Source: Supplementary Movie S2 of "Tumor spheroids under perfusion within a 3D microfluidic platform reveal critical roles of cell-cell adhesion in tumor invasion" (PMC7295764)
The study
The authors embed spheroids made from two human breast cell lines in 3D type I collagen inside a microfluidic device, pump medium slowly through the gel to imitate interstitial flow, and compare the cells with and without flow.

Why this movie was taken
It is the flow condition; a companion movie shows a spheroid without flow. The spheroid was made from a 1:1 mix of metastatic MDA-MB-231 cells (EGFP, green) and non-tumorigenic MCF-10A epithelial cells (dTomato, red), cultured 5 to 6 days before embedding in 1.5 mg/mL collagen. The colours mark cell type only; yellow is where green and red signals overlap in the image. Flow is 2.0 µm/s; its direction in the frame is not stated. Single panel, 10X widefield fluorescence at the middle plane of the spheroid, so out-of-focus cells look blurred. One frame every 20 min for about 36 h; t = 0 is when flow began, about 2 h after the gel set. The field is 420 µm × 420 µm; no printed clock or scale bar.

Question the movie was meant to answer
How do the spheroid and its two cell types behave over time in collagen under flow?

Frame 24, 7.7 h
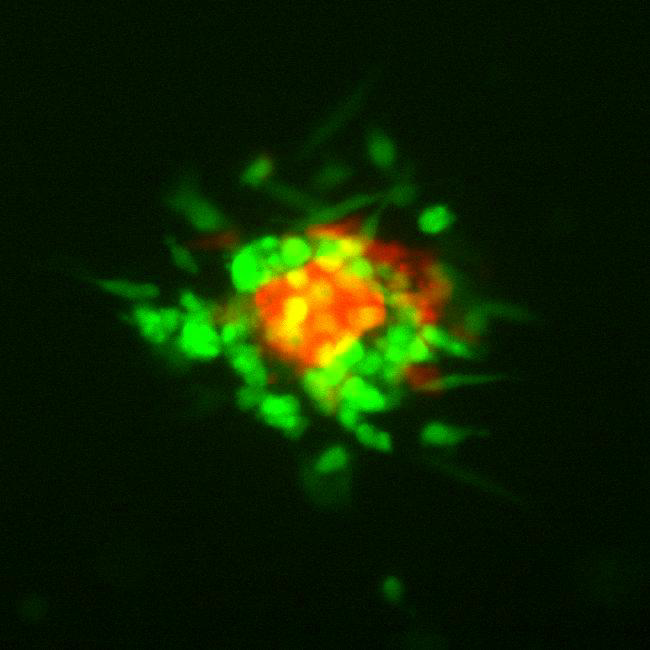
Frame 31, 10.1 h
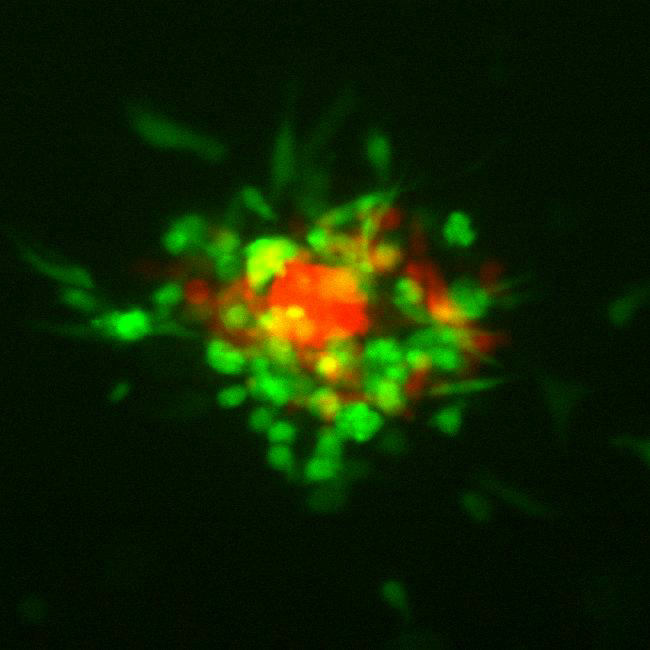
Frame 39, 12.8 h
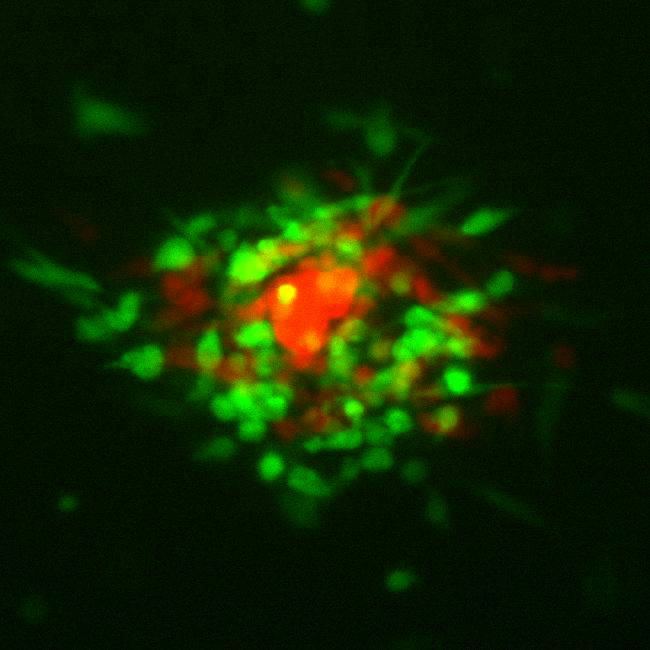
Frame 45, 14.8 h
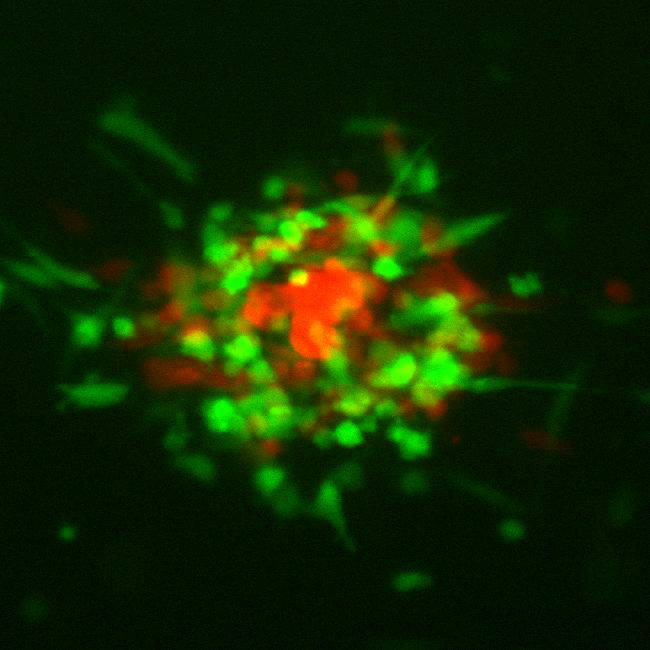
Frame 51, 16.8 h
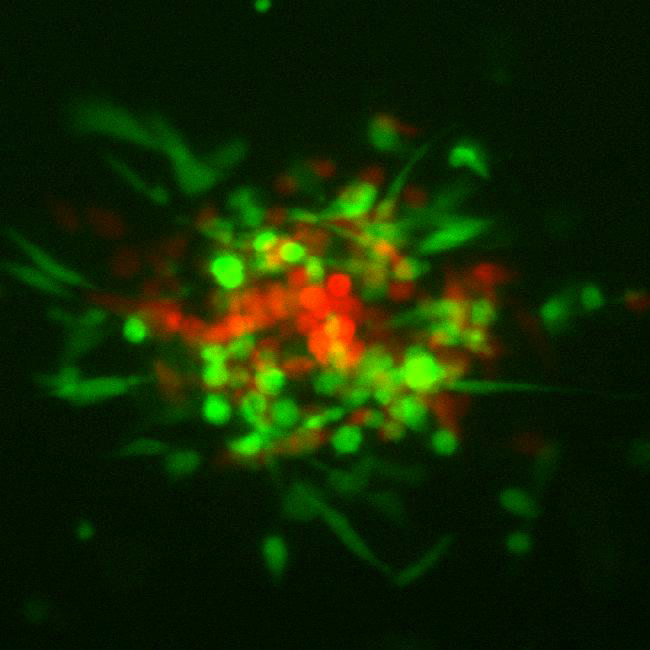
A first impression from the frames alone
The non-tumorigenic MCF-10A core dissolves almost completely, first where no cancer-cell shell covers it. Seen: dTomato cells loosen on the uncovered flank by about 5-6 h. By about 12-13 h single MCF-10A cells on opposite flanks are nearly as far out as most cancer cells, and no compact core remains by about 27 h. Known: MCF-10A cells form E-cadherin junctions and are expected to stay cohesive. Inference: because loosening begins at the bare face, direct collagen contact plus flow may be the trigger, and the cancer-cell shell may shield or restrain the core rather than lead it out. The earlier summary says the no-flow companion kept a compact MCF-10A mass, which makes flow a candidate cause, but there is one spheroid per condition and the shells differ.

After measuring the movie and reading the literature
Normal breast cell core scatters under flow
In the one flow spheroid filmed, the core of normal breast cells fell apart, while two of two spheroids without flow kept a core; the right flank spread a few hours early, but one spheroid cannot show that lack of a cancer-cell cover was the reason.

Does a cohesive core of normal breast cells fall apart because part of it lies bare against the gel? The tests that would decide this, a second flow spheroid and a filmed pure MCF-10A spheroid, do not exist in the files, so cause is untested here. What can be measured does not support the idea.

The dissolution is seen in one of one flow spheroid and none of two without flow. With flow, the share of MCF-10A signal in the largest core drops from 0.93 to 0.13 by frame 82 (0.23 at frame 108), and 0.70 then lies beyond 60 um; S1 without flow keeps 0.82. S5 without flow keeps a bright mass but does spread, its radius of gyration going from 42 to 79 um. Frames are not repeated and red does not bleach, though the early core is saturated.

The right flank does spread first, at about 3 h in eight of eight analyses; 40 of 48 covered-side sector tests pass at 5-9 h, five later and three as early. The lead is small by 10 h. But bare upper sectors are early in only one of 16 tests, and shell thickness predicts onset in one of eight combinations (rho +0.59, p 0.04, the reader's best result). A red cell also appears beneath the upper-left shell by frames 11-13.

Two comparisons matter most. First, until about 5 h total red spread is the same with and without flow (10,314 versus 10,280 um2 at frame 16), and in S1 the earliest sector was thickly covered (drift not separately checked). So the reader's early loosening is not specific to flow or to bare faces. Second, S1 holds together as its green cover falls from 0.90 to 0.47 of the surrounding ring, while the flow spheroid dissolves with its ring at 0.84 and 0.76. The ring is a projection, so this is evidence, not proof.

Figure 2A shows this very spheroid with flow running left: the early flank also faces upstream, confounding cover with flow direction.

The source paper already reports the dissolution, in 11 flow and 17 no-flow spheroids (Figure 2C), with lower E-cadherin (Figure 3) and more single MCF-10A cells (Figure 4D). It states that pure MCF-10A spheroids respond less to flow and concludes that MDA-MB-231 cells are required; I read this in text and legend, and did not see Figures S1, S4, S8 or the Figure 1 picture. Cancer cells thus appear to enable, not restrain, though a brief mechanical delay under the shell remains possible.

What is left as new is the flank order in one spheroid, in one plane. Scoring the authors' 11 flow spheroids for bare faces upstream and downstream would test it.

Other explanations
1. The reader's: a bare face triggers and the shell restrains. For: right side first in 8 of 8 analyses; rho positive in 5 of 8, one at p 0.04. Against: bare upper sectors early in only 1 of 16 tests; red under the upper-left shell by f11-13; S1 without flow stays compact as its cover falls; in S1 the earliest sector (15 degrees, f9) had the thickest shell, 23 um, though with drift not separately checked; pure MCF-10A spheroids respond less to flow. As main cause of dissolution about 0.05; as a short local mechanical delay about 0.25.
2. Upstream face first. Fig. 2A shows this spheroid with flow running left, so the early flank faces upstream and cover is confounded with flow direction. Against: total red spread equals the no-flow S1 until about 5 h, S1's right sector also starts at f9 without flow, red later reaches farther downstream (p95 184 versus 159 um at f82), and MDA-MB-231 migration is not directional (Fig. S7 legend). About 0.2 for the early lead.
3. Geometry and chance: an off-centre core touches gel there, and one focal plane cannot show cover above and below. About 0.45 for the early lead.
4. Drift, bleaching or splicing making the whole effect: a 4-7 px shift (half-size pixels) exists, but the right-flank lead survives 4 corrections. About 0.03.

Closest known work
PMC7295764 (source, opened): nearest. Same dissolution of the MCF-10A core with flow and retention without, already counted and plotted. What is left: only the flank order in one spheroid.
PMC9343607 (opened, passages): invasive 4T1 cells sort to the spheroid-collagen edge and lead non-invasive 67NR cells; same layout, with invasive cells enabling rather than restraining; different cells, no flow, collective invasion.
PMC12950161 (opened, passages): MDA-MB-231 and MCF-10A spheroids in collagen under compression, not flow; passages read do not treat core cover.
PMC10826459 (not opened, abstract opening only): interstitial flow raises TGF-beta/Smad signalling in lung cancer spheroids.
PMC8887745 (not opened, abstract opening only): spheroid invasion biased along flow-aligned collagen fibres.

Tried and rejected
A check (phase-correlation drift): no significant relation of shell to onset in the flow spheroid (rho -0.25, p 0.44) or S1 (rho -0.33, p 0.35). Two dot-tracking attempts followed the wrong feature because start coordinates were off; their correlations (onset rho down to -0.88) are discarded as wrong drift, including where they disfavoured the reader. A check used the correct dot plus zero and two fixed shifts; the dot itself moves after about f13. Bleaching, repeated frames and S4/S6 as replicates were ruled out. Left/right reach was checked for flow-axis bias. Not run: tracking or counting of single MCF-10A cells.

